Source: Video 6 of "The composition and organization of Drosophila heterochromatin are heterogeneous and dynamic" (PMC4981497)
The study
The authors look for proteins that bind or regulate Heterochromatin Protein 1a (HP1a), the protein used to mark the heterochromatin domain, and film tagged candidates in cultured Drosophila cells (S2 cells for this imaging, as far as the text says).

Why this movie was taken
It is one of a set of time-lapses of seven tagged HP1a interactors or regulators, here Lhr (Lethal hybrid rescue, also called HP3). mCherry-HP1a is red, GFP-Lhr is green. Top left: red channel; top right: green channel; bottom left: empty; bottom right: merge. No treatment is mentioned. Live imaging with a 60X objective, deconvolved; about 20 min between frames, 39 frames, printed clock about 0 h 20 min to 13 h 00 min. Scale bar 5 µm. Mitosis is the landmark used to tell G2 from G1.

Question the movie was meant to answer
Where is Lhr relative to HP1a, and does this change over the cell cycle?

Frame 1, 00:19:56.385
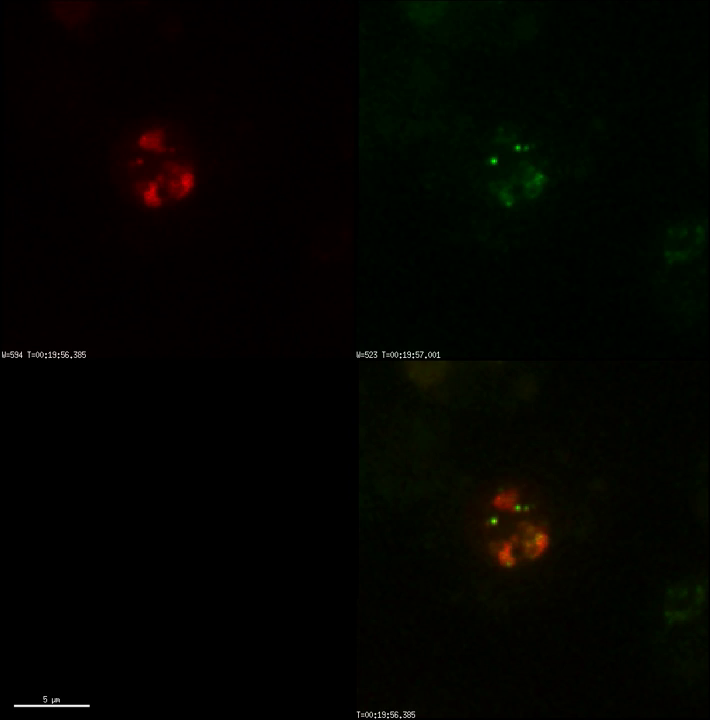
The cell is in interphase, with its heterochromatin gathered into a few large nuclear domains. These are chiefly the repeat-rich DNA around the centromeres, packaged in nucleosomes carrying methylated H3K9. HP1a binds that mark through its chromodomain, while its chromoshadow domain dimerises and recruits partners. Other work identifies Lhr as one such partner; it acts with Hmr to help silence satellites and transposons, and the pair has been mapped near centromeres and at telomeres.

Here mCherry-HP1a fills about three irregular patches plus a few small foci, separated by dim nucleoplasm that probably holds euchromatin and the nucleolus. GFP-Lhr shares this territory unevenly: it is diffuse with brighter spots in two of the large patches, weak in the third, and most concentrated in a few sharp puncta. At least two puncta coincide with tiny HP1a foci outside the large patches, so Lhr abundance does not simply follow HP1a abundance. Those puncta could be telomeres or small heterochromatic blocks, but no marker here distinguishes them. A neighbour shows Lhr with almost no HP1a signal, probably because the tagged proteins are expressed unequally.

Nothing yet separates G1 from G2. A mitosis would provide that reference and show whether Lhr's pattern is rebuilt alongside HP1a's.

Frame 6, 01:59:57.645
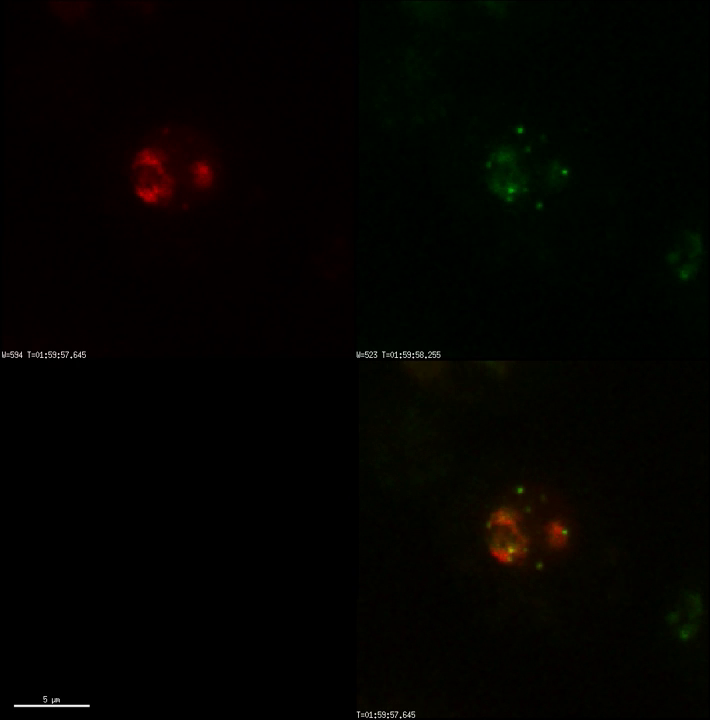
The nucleus stays in interphase and keeps its heterochromatin partitioned while that chromatin shifts position. The compact, Lhr-poor HP1a domain swings about a quarter turn around the nucleus, mostly between 1:00 and 1:20. The other two domains, already nearly touching, now appear as one ring-shaped mass. Nuclear rotation probably accounts for much of this, so the ring could reflect true coalescence or a new viewing angle.

Lhr remains spread through the larger mass, including its HP1a-poorer core, and stays weak in the compact domain. In other work HP1a exchanges within seconds to minutes, so a difference lasting 100 minutes suggests that local sequence or partners, perhaps Hmr, set Lhr occupancy rather than HP1a alone.

Lhr puncta persist outside the large domains, and two still sit on faint HP1a foci, supporting small, stable binding sites. More puncta are visible now, but movement through focus could explain that. Without a mitosis, the cell-cycle phase remains unknown.

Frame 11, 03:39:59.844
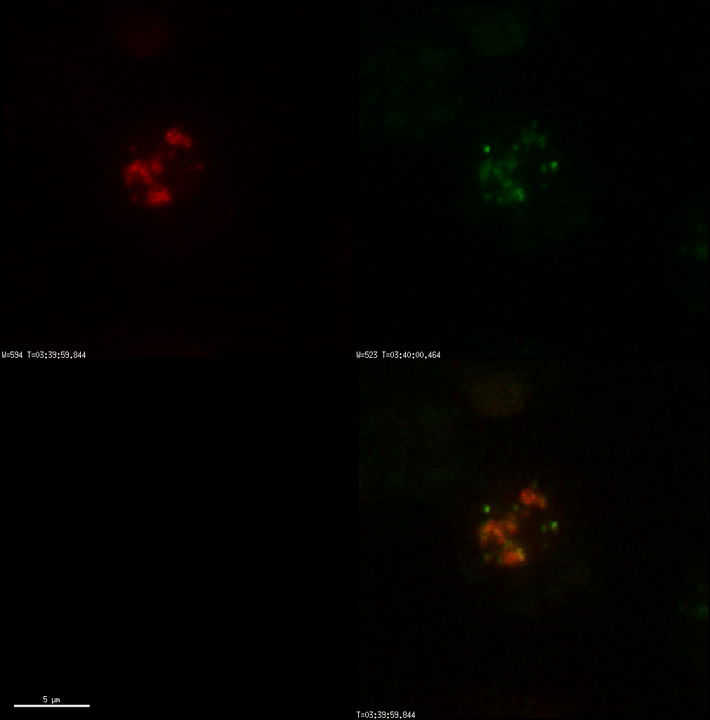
The nucleus is still in interphase and turns as a unit, carrying its heterochromatin with it. The compact HP1a domain and the brightest outlying Lhr punctum swing one way by 2:20, reverse together by 2:40 and then slow after 3:00. This shared motion strengthens the earlier rotation idea, with cytoskeletal forces on the nuclear envelope a plausible driver.

The large HP1a mass opens from a ring into connected clumps, so the ring was not a stable fusion. Changing orientation may explain part of this, but the domains probably also deform and loosen. The compact domain becomes more lobed too. Nothing shows mitotic condensation or HP1a loss.

Lhr stays within these clumps as they rearrange and is now patchily visible in the compact domain. That domain nevertheless still carries only about half to two-thirds as much Lhr per HP1a as the large mass, so the difference between them is one of degree and outlasts several changes of view. Two outlying Lhr puncta still coincide with faint HP1a foci, consistent with stable, high-occupancy sites.

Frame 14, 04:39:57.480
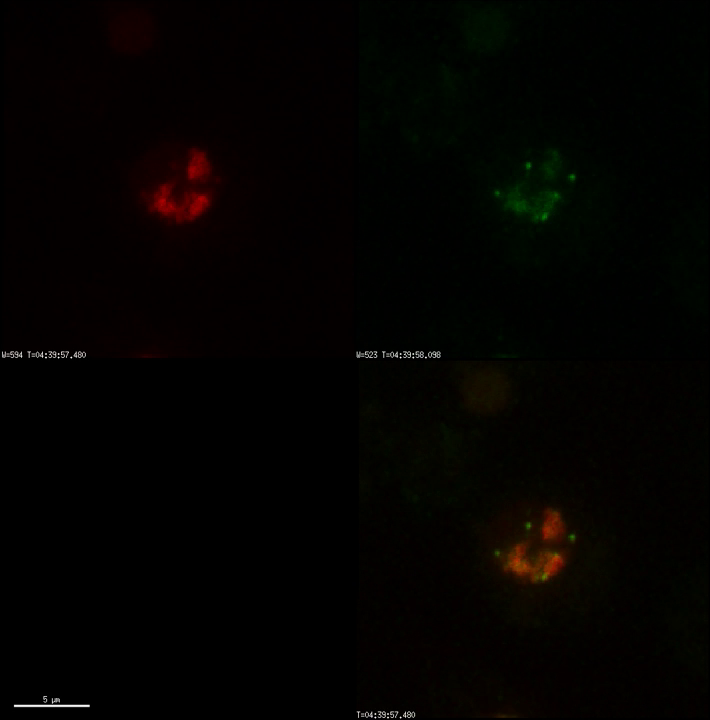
The nucleus remains in interphase and keeps reshuffling its heterochromatin without fusing it lastingly. The large HP1a mass curves from clumps into a C by 4:00, the compact domain appears to join it at 4:20, and the two are separated again by 4:40, leaving a U-shaped mass beside the compact domain. Overlap in depth as the nucleus turns could produce this brief joining. If they did touch, contact alone did not merge them within 20 minutes, perhaps because each domain's chromatin tethers hold it back.

Lhr follows the large mass through each shape and stays fainter in the compact domain, though detectable there at 4:40. This favours a difference in Lhr level rather than its absence. A sharp Lhr punctum also marks the lower part of the large mass from 4:00 on, brightest at 4:20, so concentrated Lhr sites are not confined to the outlying foci. Three outlying puncta remain at 4:40, at least one on faint HP1a. Without mitosis, the cycle phase is still unassigned.

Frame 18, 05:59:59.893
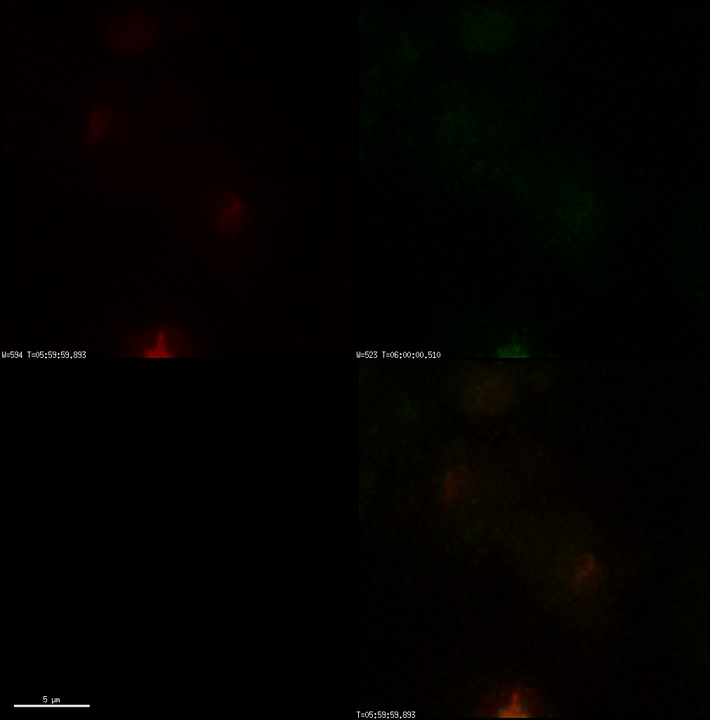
The cell gathers its heterochromatin to one side of the nucleus and then divides, and HP1a returns to the daughter chromosomes ahead of most Lhr. By 5:00 the separate domains form one continuous crescent, and by 5:20 one clumped, one-sided mass. Lhr evens out with them: the part that was probably the compact domain now holds as much Lhr per HP1a as the rest. Outlying Lhr puncta persist to 5:20. Viewing angle may add to the apparent merging.

By 5:40 the cell is in mitosis: both proteins are spread through a rounded cell about 10 µm across, with only a faint central HP1a enrichment, probably on the chromosomes. In other work Aurora B phosphorylates H3S10 and ejects HP1a while the methyl mark stays; losing that anchor may also release Lhr.

At 6:00 HP1a is concentrated on two masses about 10 µm apart, consistent with late anaphase or telophase. Lhr is still mostly a haze over both daughters, without puncta. It is raised about 1.5-fold over each mass, against 2.5- to 3-fold for HP1a, although leak between channels could supply part of that weak signal. Lhr may therefore be starting to rebind while HP1a is itself only partly reloaded.

Mitosis now places the preceding interphase in G2, certainly its end and probably most of the five hours.

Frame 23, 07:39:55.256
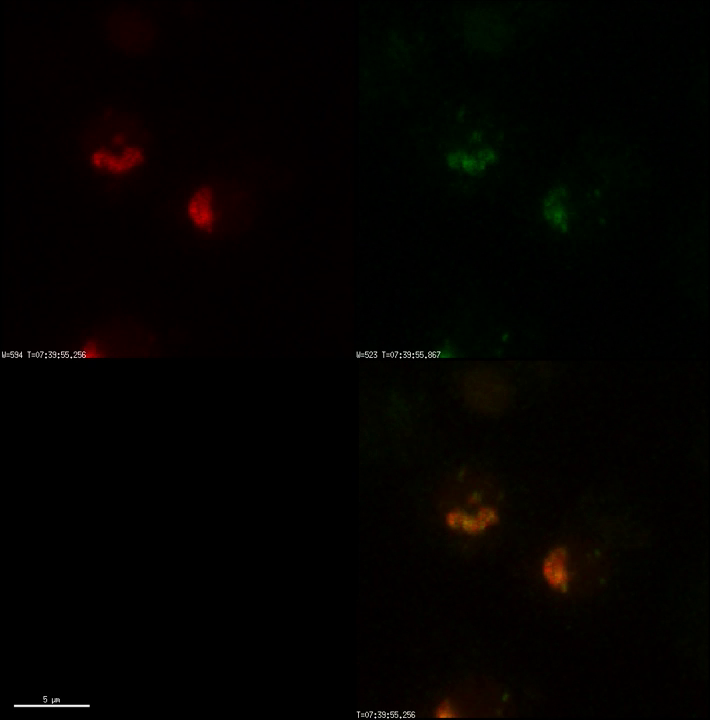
Both daughters are now in early G1 and rebuild heterochromatin with Lhr in it. By 6:20 Lhr is concentrated about four- to fivefold on each compact HP1a mass, with roughly twice as much Lhr per HP1a as at 6:00, so most reloading takes no more than about 20 minutes. That suits re-binding of the existing Lhr pool, probably through restored HP1a and Hmr contacts, though new synthesis is not excluded.

Each daughter gathers most of its HP1a into one cap at the nuclear edge, unlike the several domains of most of the preceding interphase, although these had already drawn together by 5:20. Anaphase drags centromeres poleward first, so this is probably a Rabl arrangement, with pericentromeric DNA still clustered. Bright Lhr puncta reappear by 6:40, but not all are nuclear: two in the upper daughter lie 1 to 1.5 µm outside its HP1a-marked nucleus, and one about 2 µm out at 7:00. They may be Lhr assemblies in the cytoplasm awaiting import or dispersal. None is seen outside after that.

At 7:20 and 7:40 the puncta are inside and most lie across the nucleus from the cap, where Rabl nuclei hold telomeres. This fits the telomere idea without proving it. A few in the upper daughter match faint HP1a foci. The caps later turn, in the upper daughter by about half a turn from 7:00 to 7:40, with puncta staying opposite, so the nuclei probably rotate whole.

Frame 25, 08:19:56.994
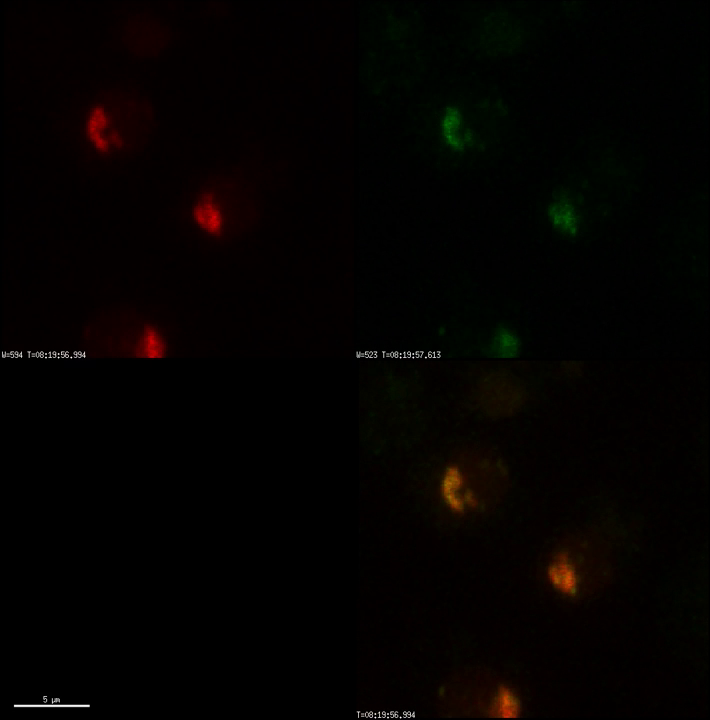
Both daughters keep their heterochromatin gathered at one side of the nucleus with Lhr bound within it, and the upper daughter is loading more Lhr: its cap goes from about 0.44 to 0.51 units of Lhr signal per unit of HP1a between 7:40 and 8:20. The cells are probably in G1 or just leaving it. In another film of this study, PCNA foci that mark S phase appear within two hours of division, a point these daughters have now passed, so G1 can no longer be assumed.

The upper daughter's HP1a goes from a crescent to a ring at 8:00, then to a crescent facing about a quarter turn away at 8:20. A bowl-shaped cap turning with its nucleus would look like this. Its HP1a-poor hollow may hold the nucleolus, since rDNA lies within heterochromatin, but nothing here marks it. The lower daughter's cap changes shape only slightly.

Lhr stays with HP1a through every view. The upper daughter's outlying puncta remain across from the cap, faintly at 8:20, while the lower daughter's are nearly lost by then, perhaps by leaving focus. In a neighbour cut off by the field edge, the HP1a cap and an Lhr punctum swap sides by 8:20. That supports whole-nucleus rotation and opposed poles, though this neighbour's cycle phase is unknown and the puncta are still not proven telomeres.

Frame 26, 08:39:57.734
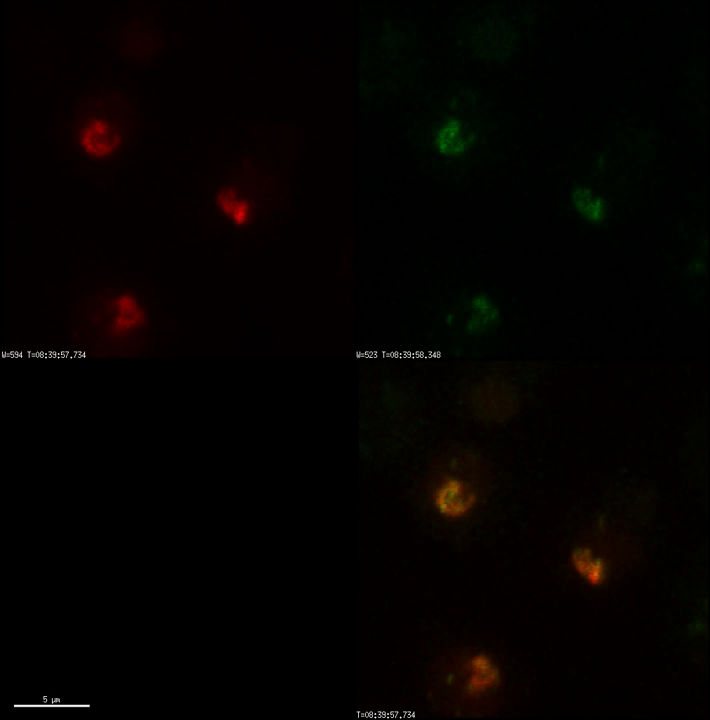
Both daughters remain in interphase, and their heterochromatin stays gathered on one side of the nucleus with Lhr inside it. The upper daughter's HP1a crescent becomes a nearly closed ring again. Its cap and the faint outlying Lhr signal have shifted the same way around the nucleus and remain roughly opposite, as expected if the whole nucleus turned and tilted the bowl-shaped cap toward view. Lhr follows the ring and is weak in its hollow.

The lower daughter's cap now has two lobes with a notch facing the nuclear interior. This could be local loosening or another viewing angle. Lhr occupies both lobes, but the HP1a-brightest tip is relatively Lhr-poor, so their ratio still varies within one domain. A faint Lhr punctum beyond the cap, near weak HP1a, suggests the earlier near-loss was a focus effect.

The neighbour, now further into view, also has HP1a and Lhr together. Its outlying punctum lies about half as far from the main mass, probably through tilt, though chromatin movement is possible.

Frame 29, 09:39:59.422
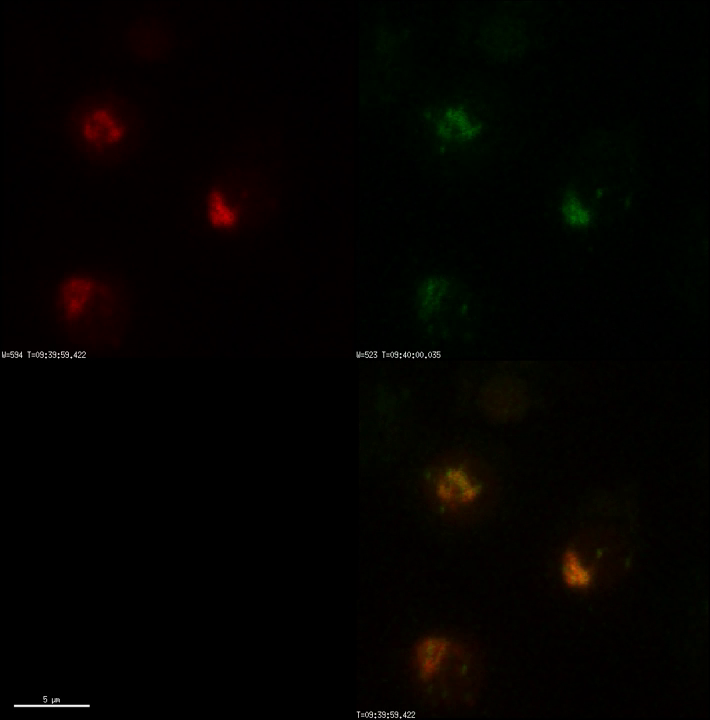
Each daughter keeps its one-sided arrangement while its nucleus reorients, so Lhr stays tied to the same chromatin sites. The lower daughter's HP1a cap swings along the nuclear edge by 9:00, then back and beyond by 9:40. Its two outlying Lhr puncta again lie across the nucleus, and the nearer one sits on a faint HP1a focus. The neighbour's cap and punctum swap sides between 9:20 and 9:40, after their separation widened again at 9:00. This favours tilt over chromatin movement for the earlier narrowing.

The upper daughter best supports the bowl idea. Its heterochromatin is a flattened mass at the nuclear edge at 9:00, then an open ring near the nuclear centre at 9:40, with Lhr puncta beside it rather than opposite. A cap turned end-on would look like this, though some loosening is possible.

Lhr still follows HP1a in the large domains and is now accumulating in the lower daughter's cap too, where Lhr signal rises by about a quarter between 9:00 and 9:40 while HP1a rises only about a tenth. Newly made Lhr or recruitment from the nucleoplasm could supply it, though focus could contribute over so short a time. Almost four hours after mitosis, the cycle phase is unmarked, and S phase may already have begun.

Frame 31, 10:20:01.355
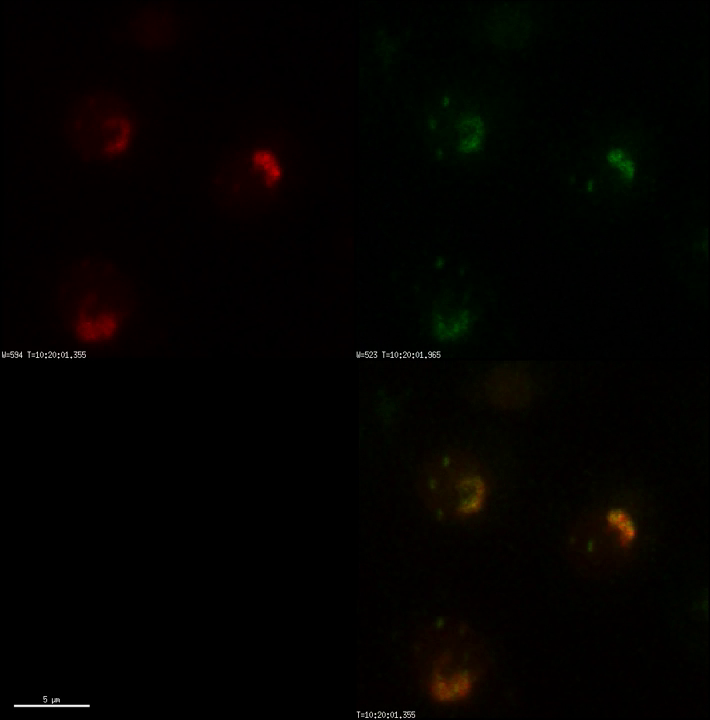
Each nucleus keeps its polarised heterochromatin while reorienting, and Lhr stays bound to the same two kinds of site. The upper daughter gives the clearest test. Its HP1a ring persists at 10:00, then becomes a crescent at the nuclear edge by 10:20, with three Lhr puncta across the nucleus. A bowl-shaped cap turning from end-on to side view would do this, so the 9:40 ring probably was not lasting loosening.

The lower daughter's cap swings most of a half turn around its nucleus by 10:20, with Lhr puncta opposite throughout. The neighbour's cap moves the other way around its edge, and a punctum lies opposite it at 10:20. These contrary turns argue against stage rotation and suggest that each cell turns its own nucleus.

Lhr lines the caps, and in all three nuclei at least one punctum appears to match a faint HP1a focus. That fits small, Lhr-rich heterochromatic sites, possibly telomeres. No condensation or new clustering marks a cycle transition.

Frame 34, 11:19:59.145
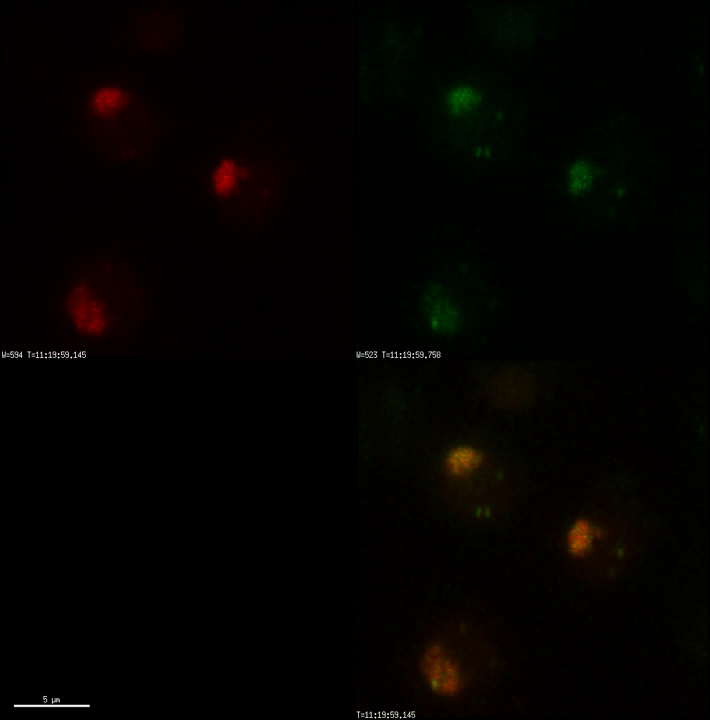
Both daughters turn their nuclei with the heterochromatin still polarised, and Lhr stays in place throughout. The lower daughter is clearest: its HP1a cap travels steadily about a third of a turn along the nuclear edge, and its Lhr puncta move the same way to stay across from it. The upper daughter flips faster, its cap crossing to the other side by 10:40 while the puncta swap too. This coordinated motion again favours whole-nucleus rotation over chromatin migration.

The upper cap splits into about three clumps at 10:40 but is one compact mass by 11:20, so any loosening was brief or only a view into the bowl. The neighbour's domain similarly spreads, then tightens, while its opposite punctum nearly disappears, probably through tilt.

Lhr fills every cap shape. Two upper-daughter puncta now sit about 0.5 µm apart near faint HP1a. They could be two chromosome ends or replicated sisters, so they do not establish S phase.

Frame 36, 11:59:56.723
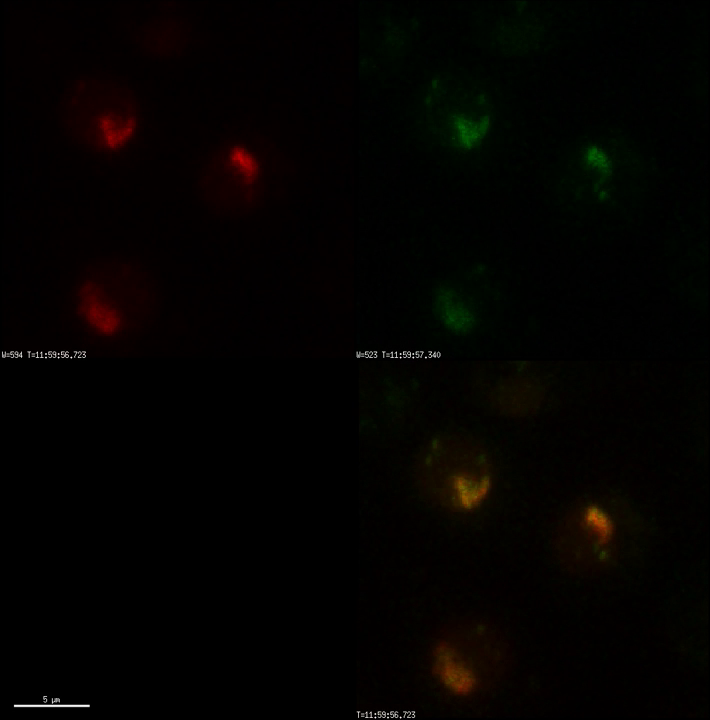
Both daughters keep turning nuclei in which the main heterochromatin lies at one side, and Lhr stays on its sites throughout. The upper daughter's HP1a cap shifts only modestly by 11:40, then crosses to the other side by 12:00 while its Lhr puncta swap the opposite way. The cap is now V-shaped, hollow toward the nuclear interior, as a tilted bowl would look. The lower daughter's cap moves steadily from one side over the top of its nucleus and flattens along the edge. Its main punctum follows on faint HP1a, but now sits near the cap's tip, so the opposition is only approximate in this view. The neighbour barely turns, supporting cell-by-cell rotation.

Lhr fills both daughters' caps in every shape. The upper daughter's close pair of puncta may be the two now about 1 µm apart; if so, separate chromosome sites are likelier than cohesin-held sisters. About six hours after division, no condensation or HP1a release appears, so the cells remain in interphase, with G1 still unproven.

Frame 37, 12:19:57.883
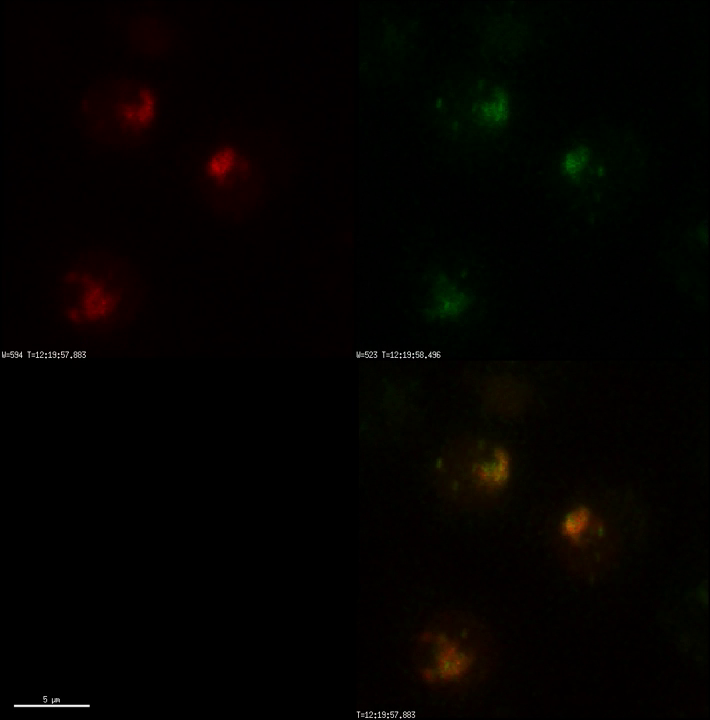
Both daughters keep turning their nuclei as units, with the heterochromatin polarised and Lhr carried along. In the upper daughter, the HP1a cap travels about a sixth of a turn along the nuclear edge. Three Lhr puncta appear to move the same way, the brightest on a faint HP1a focus, which favours whole-nucleus rotation over migration of the cap alone. Its close pair of puncta may now be more than 1 µm apart, again favouring separate chromosome sites over joined sisters.

The lower daughter's cap rounds up as it moves around the edge. Its punctum, still on faint HP1a, follows beside the cap rather than opposite it, so the two-pole arrangement is loose here.

The neighbour's elongated domain opens into a main mass with two arms around a hollow facing the nuclear edge, unlike a simple inward-facing bowl. Tilt or local loosening could produce this. Lhr stays in the main mass but is weaker in the arms, so HP1a density alone probably does not set Lhr level. No nucleus shows mitotic condensation or HP1a release.

